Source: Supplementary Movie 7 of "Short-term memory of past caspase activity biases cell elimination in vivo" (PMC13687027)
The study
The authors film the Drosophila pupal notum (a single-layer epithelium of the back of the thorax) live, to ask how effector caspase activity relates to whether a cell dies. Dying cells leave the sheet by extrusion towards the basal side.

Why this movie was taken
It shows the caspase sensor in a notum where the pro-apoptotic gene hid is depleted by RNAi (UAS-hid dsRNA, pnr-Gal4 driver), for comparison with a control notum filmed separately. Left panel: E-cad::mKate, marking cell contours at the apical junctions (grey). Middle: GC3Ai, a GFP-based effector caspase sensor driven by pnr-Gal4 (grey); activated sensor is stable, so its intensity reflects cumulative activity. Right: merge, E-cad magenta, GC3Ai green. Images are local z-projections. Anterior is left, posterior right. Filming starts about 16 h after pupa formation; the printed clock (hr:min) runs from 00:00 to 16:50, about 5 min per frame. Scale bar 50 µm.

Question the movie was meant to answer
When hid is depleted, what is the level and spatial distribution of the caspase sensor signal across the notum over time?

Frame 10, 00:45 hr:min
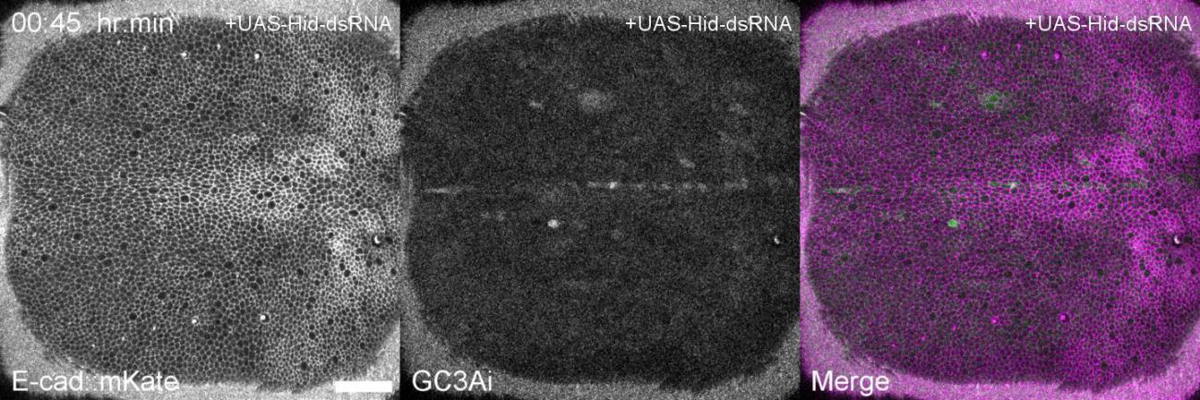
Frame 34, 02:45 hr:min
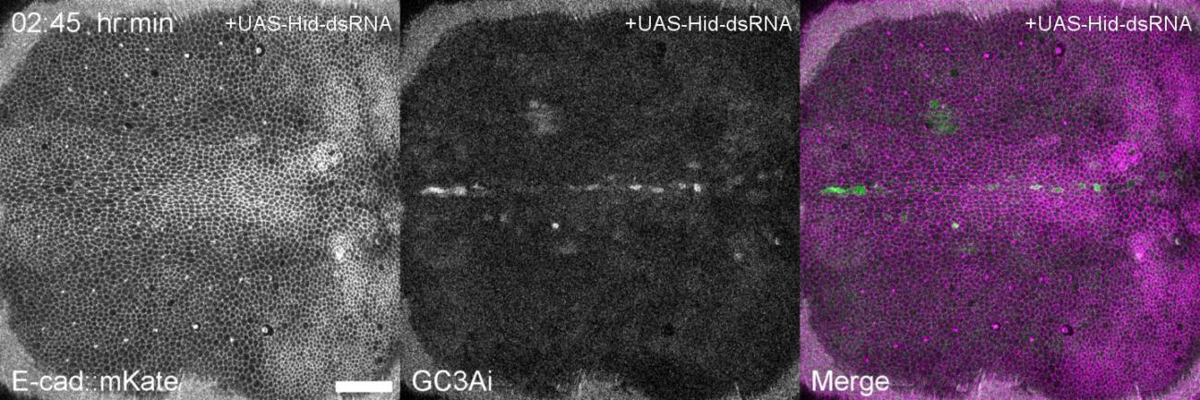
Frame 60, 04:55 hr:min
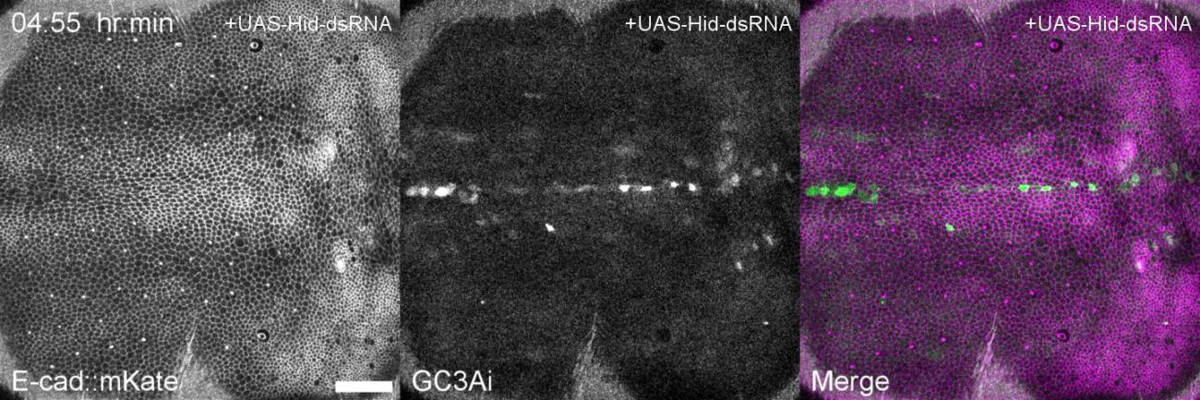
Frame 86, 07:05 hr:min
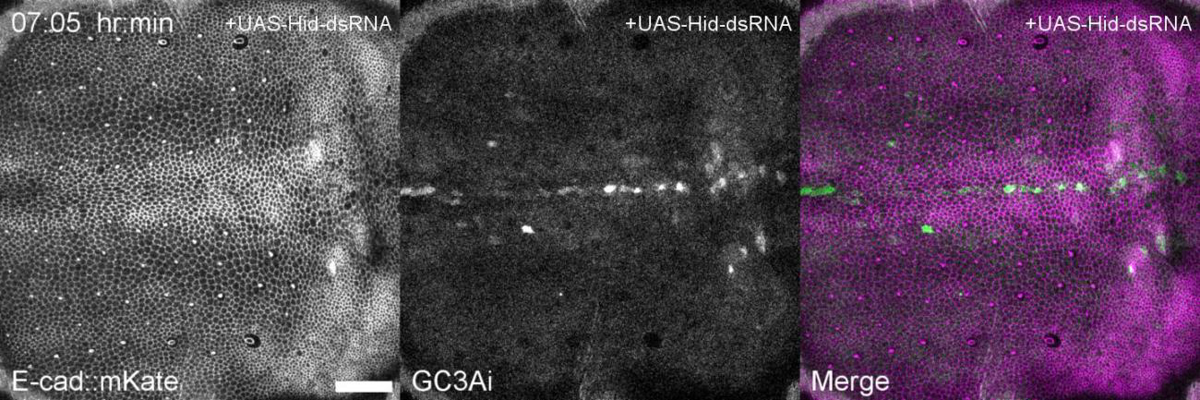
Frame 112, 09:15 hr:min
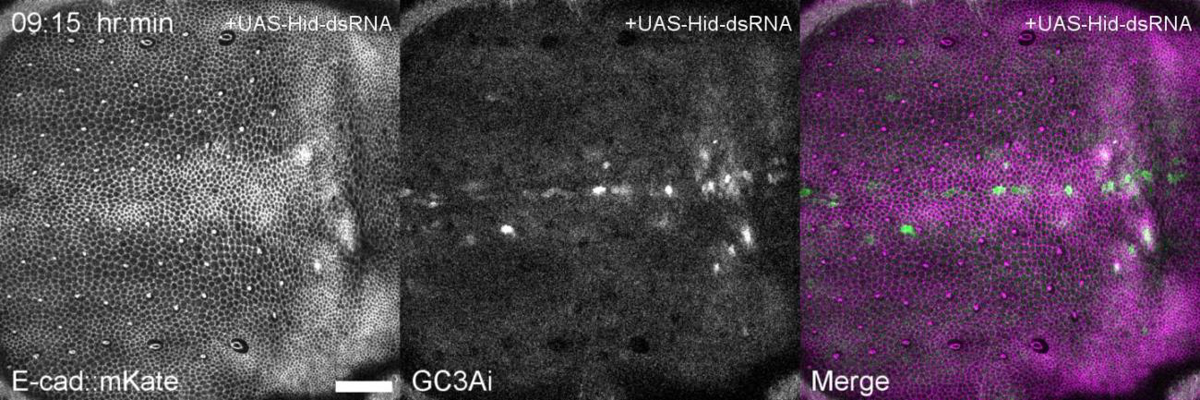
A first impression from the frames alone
Positive midline cells divide hours after the surrounding mitotic burst, anterior cells first and then neighbouring posterior cells in succession. Seen: rounded apices are abundant around the posterior midline at 00:00-01:55 and become rare by about 02:45. Strongly positive cells round later: anterior ones at about 03:45-04:40, then two adjacent posterior ones that split at about 06:00 and 06:40, when few neighbours are round. Inference: caspase-positive cells may be delayed in G2, or may make an extra division. The neighbour-after-neighbour order could also be shared lineage timing, or one division relieving compression on the next cell. The background predicts none of this.

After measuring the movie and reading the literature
Two bright caspase-marked midline cells divide late
In one fly back with the death gene hid knocked down, two of four tracked, strongly caspase-marked midline cells divided about three to four hours after most midline neighbours, but whether caspase activity has anything to do with the delay is untested.

What cannot be tested comes first. This movie has no cell-cycle marker and no caspase block, and no second hid-depleted animal with this sensor is available. Any causal link between caspase activity and late division is therefore untested.

What is seen is narrow. Two of four tracked bright cells in the posterior midline row round and divide, at 06:00 and about 06:40, with matching large apices in E-cadherin. Most posterior midline divisions ended within two hours. Neither cell had divided earlier in the film, which argues against an extra division within it. The other two bright cells did not divide while followed; one shrank and disappeared.

The anterior half of the claim is weaker. Positive cells there round from 02:25, earlier than reported, and dark, enlarged unlabelled cells lie beside the later ones. The order described is one pair of posterior cells, with a dim cell between them.

Is brightness linked to lateness? The counts point both ways. In the strict row, all 13 mitoses of the main wave were dimmer than the first late cell at the same moment, and 12 of 13 dimmer than the second; no unlabelled late mitosis was found in that row. Against this, two weakly labelled cells did divide during or just after the wave, unlabelled cells 25-32 pixels away rounded late, and wave dividers were only slightly dimmer than the row in general (p about 0.05). In the control notum, labelled and unlabelled midline divisions did not differ in three of four positions, but labelled ones were later in the fourth (p 0.004), where signal also rises with time.

I tested one rival further. Supplementary Fig. 5 shows a JNK reporter in a midline row, and JNK can stall G2 in wing discs. In the JNK movie, reporter-positive midline cells divided with the wave, 13 of 17 by frame 19 against 19 of 43 negative ones, and not later (p 0.29). The fading reporter limits that test.

The best account, held at about 65%, is the tail of a normally staggered division round. Notum cells are known to wait in G2 and be released locally by Notch and String, and a stable sensor accumulates in cells that have not divided. Against it, the late cells were already bright early.

The paper notes that some dying cells divide, but I found no analysis of division time against caspase history; Fig. 3B itself was not available. Proliferation of caspase-experienced cells is known in wing discs. What remains new is two cells in one animal.

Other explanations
(1) Sublethal caspase activity delays mitosis, ~12%: for, the 13/13 and 12/13 brightness counts; against, two weakly positive in-burst dividers, control mostly null, n = 2. (2) Shared upstream state such as JNK, ~10%: for, TRE-RFP marks a midline row that looks like the GC3Ai row, and JNK stalls G2 in wing discs; against, TRE-positive midline cells in Movie 10 divide with the wave, 13 of 17 by frame 19 against 19 of 43 negative, not later (Mann-Whitney p 0.29), though TRE signal fades with time and bleeds between neighbours. (3) Extra division, ~5%: no earlier division of A or B in film; divisions before filming unseen. A/B areas about twice C/D might mean C and D had already divided, but thresholded area depends on brightness. (4) Neighbour relay or relief of compression, ~5%: one pair, ~40 min apart. (5) Artefact, ~3%: E-cad apices match for A and B.

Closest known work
Nearest: PMC4958321 (passages opened): notum epithelial cells are G2-arrested and divide in a local order set by Notch/String; same tissue, no caspase sensor. PMC4811803: notum division maps 14-28 h APF, no caspase. PMC6389326: JNK causes G2 stalling in wing discs; caspase-experienced cells later proliferate, not shown to be the stalled ones. PMC10770159: cells with past caspase activity proliferate in irradiated wing discs, followed as clones. PMC9233712: midline extrusion and caspases. Left as new: only the live sight of two brightly GC3Ai-positive midline cells dividing late in one hid-RNAi notum.

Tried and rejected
My first report called several in-burst dividers comparably bright; the check shows only 2 of 13 with clear own signal and all dimmer than A, so that is withdrawn, and 'not supported' becomes 'cannot tell'. JNK as a class-wide delay was tested in Movie 10 and not supported. The f95-99 hit is rejected. C and D blob tracks merge at ~f104 and are unused after. The control's brightest late hit could not be resolved as a division. Late detector hits are upper bounds; the detector is weak in the anterior.

